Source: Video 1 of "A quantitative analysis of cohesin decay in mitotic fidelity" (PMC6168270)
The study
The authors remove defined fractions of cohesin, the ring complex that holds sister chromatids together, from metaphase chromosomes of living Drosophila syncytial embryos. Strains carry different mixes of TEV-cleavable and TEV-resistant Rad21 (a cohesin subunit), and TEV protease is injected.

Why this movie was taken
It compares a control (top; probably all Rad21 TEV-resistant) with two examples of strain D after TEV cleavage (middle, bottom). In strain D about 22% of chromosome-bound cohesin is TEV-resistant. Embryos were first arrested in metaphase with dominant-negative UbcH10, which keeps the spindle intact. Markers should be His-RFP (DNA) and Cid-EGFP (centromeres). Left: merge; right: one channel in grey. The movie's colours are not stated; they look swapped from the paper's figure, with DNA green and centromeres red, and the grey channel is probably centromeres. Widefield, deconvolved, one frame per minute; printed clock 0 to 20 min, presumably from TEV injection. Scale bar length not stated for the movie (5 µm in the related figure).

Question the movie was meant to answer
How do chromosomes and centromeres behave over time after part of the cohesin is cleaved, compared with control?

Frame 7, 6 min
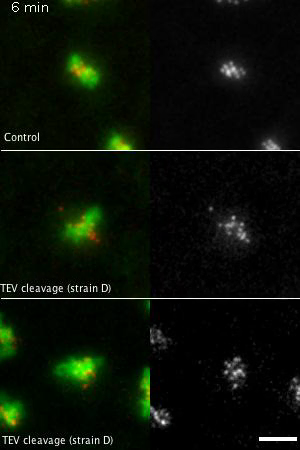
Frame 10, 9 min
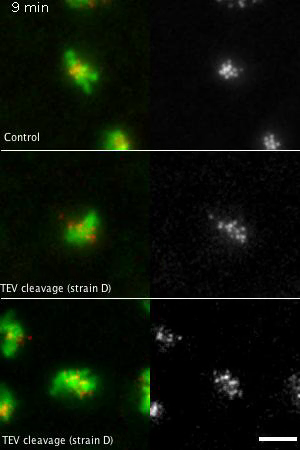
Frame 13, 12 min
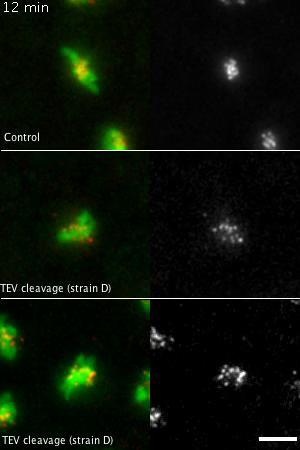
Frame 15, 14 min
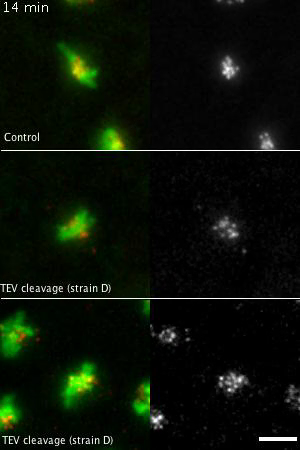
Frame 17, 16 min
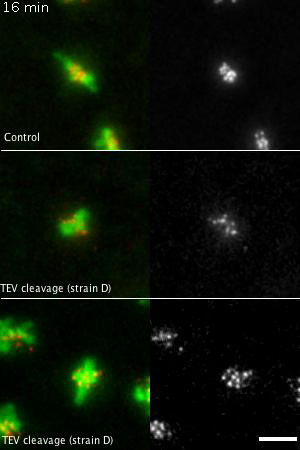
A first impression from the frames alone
Outlying centromeres repeatedly go out and back along one line instead of reaching a pole. Seen: an outlier leaves by 5-6 min, returns much of the way at 7 min, goes out through 11 min, and dots reappear on the same axis at 13-15 and 19 min. The lower-embryo neighbour shows similar exits and returns. Known: fully separated sisters in this system move poleward and then shuffle between poles. Inference: confined reversals near the equator suggest an elastic tether (residual cohesin, catenated DNA or stretched chromatin), or a chromosome that keeps losing and regaining one attachment. One frame per minute leaves identity uncertain.

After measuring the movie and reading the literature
Stray centromeres shuttle after most cohesin is cut
In one of three fly-embryo nuclei measured after most of the cohesin glue was cut, one or two centromeres at a time left the chromosome plate along a single line and came back; the authors already report and explain such oscillations from this same movie, and the chromosome involved is unknown, perhaps the tiny fourth.

The tests that would fix the mechanism are missing: no pole, checkpoint or chromosome-specific label, and one frame per minute. The test I could run for a small chromosome on the stray dots failed.

The observation itself holds. In a metaphase-arrested embryo the spindle keeps pulling on chromosomes; after TEV removes about four fifths of their cohesin, the large chromosomes mostly stay together while centromeres wander. In the middle nucleus, centromere dots lie more than 2.5 µm from the DNA centroid in 16 of 16 frames from 5 to 20 min, on one axis (24 detections, R=0.93). The control has none, maximum 1.73 µm. The upper-left dot runs from 5.0 µm in to 2.5, out to 4.3, 4.9 at 13 min, back to 2.6, then out to 4.7. This is clear in only 1 of 3 strain D nuclei measured; a lower-embryo neighbour shows smaller excursions and the central lower nucleus no sustained ones.

The first reader missed an outlier on the opposite side. Both sides are occupied together in 7 frames, with spans of 5.1-8.6 µm.

The interpretation is partly supported. Repeated gain and loss of attachment is reasonable and is the authors' view, but not tested on these dots. A tether is neither needed nor excluded. That the dots fail to reach a pole is unproven: with a spindle of about 10 µm, 4-5 µm could be near one. Different centromeres may take turns.

I first thought the far dots carried tiny DNA puncta, as chromosome 4 would. That was mainly video colour compression: blue rises as much as green, and brightness in the merge matches the centromere signal alone. Five of 24 detections are also as bright as plate centromeres. Chromosome 4 remains possible, about 45%, because the paper says it sometimes detaches in this strain, no arm follows the dots, and the spans far exceed the plotted distances for chromosomes 2 and 3. Stretched centromeres of larger chromosomes remain open.

The source paper already covers the behaviour: centromeres 'engaged into oscillations across the metaphase plate (Video 1)', likened to isolated chromatids cycling through attachment and detachment, with fluctuating Mad2 in support. Shuffling of fully separated fly chromatids is also known, as are partial scattering in human cells and threads between rejoining oocyte homologs.

Verdict: real, but reported and explained in the source. What is left is numbers for one nucleus and an unproven identity. A chromosome-4 label, a spindle marker and 3D imaging every few seconds would settle it.

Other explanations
1. Elastic tether (residual cohesin, catenated or stretched chromatin) causes the returns. For: pericentromere stretching in Fig. S2C; threads do this in fly oocytes. Against: spans of 8.2-8.6 µm; no thread seen, though a thin one could be invisible here; recoil cannot be measured at 1 frame/min. About 20% as main cause; untested, not excluded.
2. Stretched centromeres of large, still-cohered chromosomes. For: the DNA test does not show separate DNA on the dots and some dots are plate-bright. Against: dots up to 3.2 µm beyond the DNA edge; S2C range. About 35% for the far dots, likely for dots near the plate.
3. Different centromeres make successive excursions. For: brightness 0.46-1.2 among the left dots, two dots on one side at 10 min, missing left dot at 16 and 18 min beyond 2.5 µm. Against: smooth outward run 7-11 min. About 40%; compatible with any cause above.
4. Noise, drift or focus as the whole pattern. Against: dots at least 10 noise units, collinear, absent in control. Under 5%; single disappearances may be focus or threshold.

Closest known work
PMC6168270 (opened; source) is the nearest: same movie, same oscillations and explanation, chromosome-4 detachment stated. Left over: only numbers for one nucleus and a possible, unproven chromosome-4 identity.
PMC5451211 (passages opened): after full cohesin cleavage in arrested fly embryos, isolated chromatids move poleward then shuffle between poles. Same behaviour and system; differs in that all sisters separate.
PMC3149067 (passages opened): partial, uncoordinated cohesion loss scatters some chromatids in arrested human cells. Other organism and slower.
PMC2615114 (passages opened): achiasmate homologs in fly oocytes separate and rejoin, joined by heterochromatic threads. Meiotic homologs, not sisters.
PMC3080273 (passages opened): embryo spindle length about 10 µm only.
Oliveira 2010 and Mirkovic 2015 were not found by search and not opened.

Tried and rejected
My own first claim that each far dot carries a DNA punctum: rejected. A check gave a green excess, but blue rises equally and luminance matches Cid alone (slope 0.290 against 0.299 expected; residual about 1 luminance level), so it is mainly a compression artefact. A simple 4:2:0 simulation alone gave only 2-4 green levels, so the chroma loss must be stronger than subsampling; a small DNA remnant is neither shown nor excluded.
Noise, drift or focus as the whole cause: rejected. The low-threshold lower-panel detection in a check ('17 of 17') was swamped by specks and replaced by a check. The a check control kymograph was off-centre and not used. Video 2 cannot test the finding.

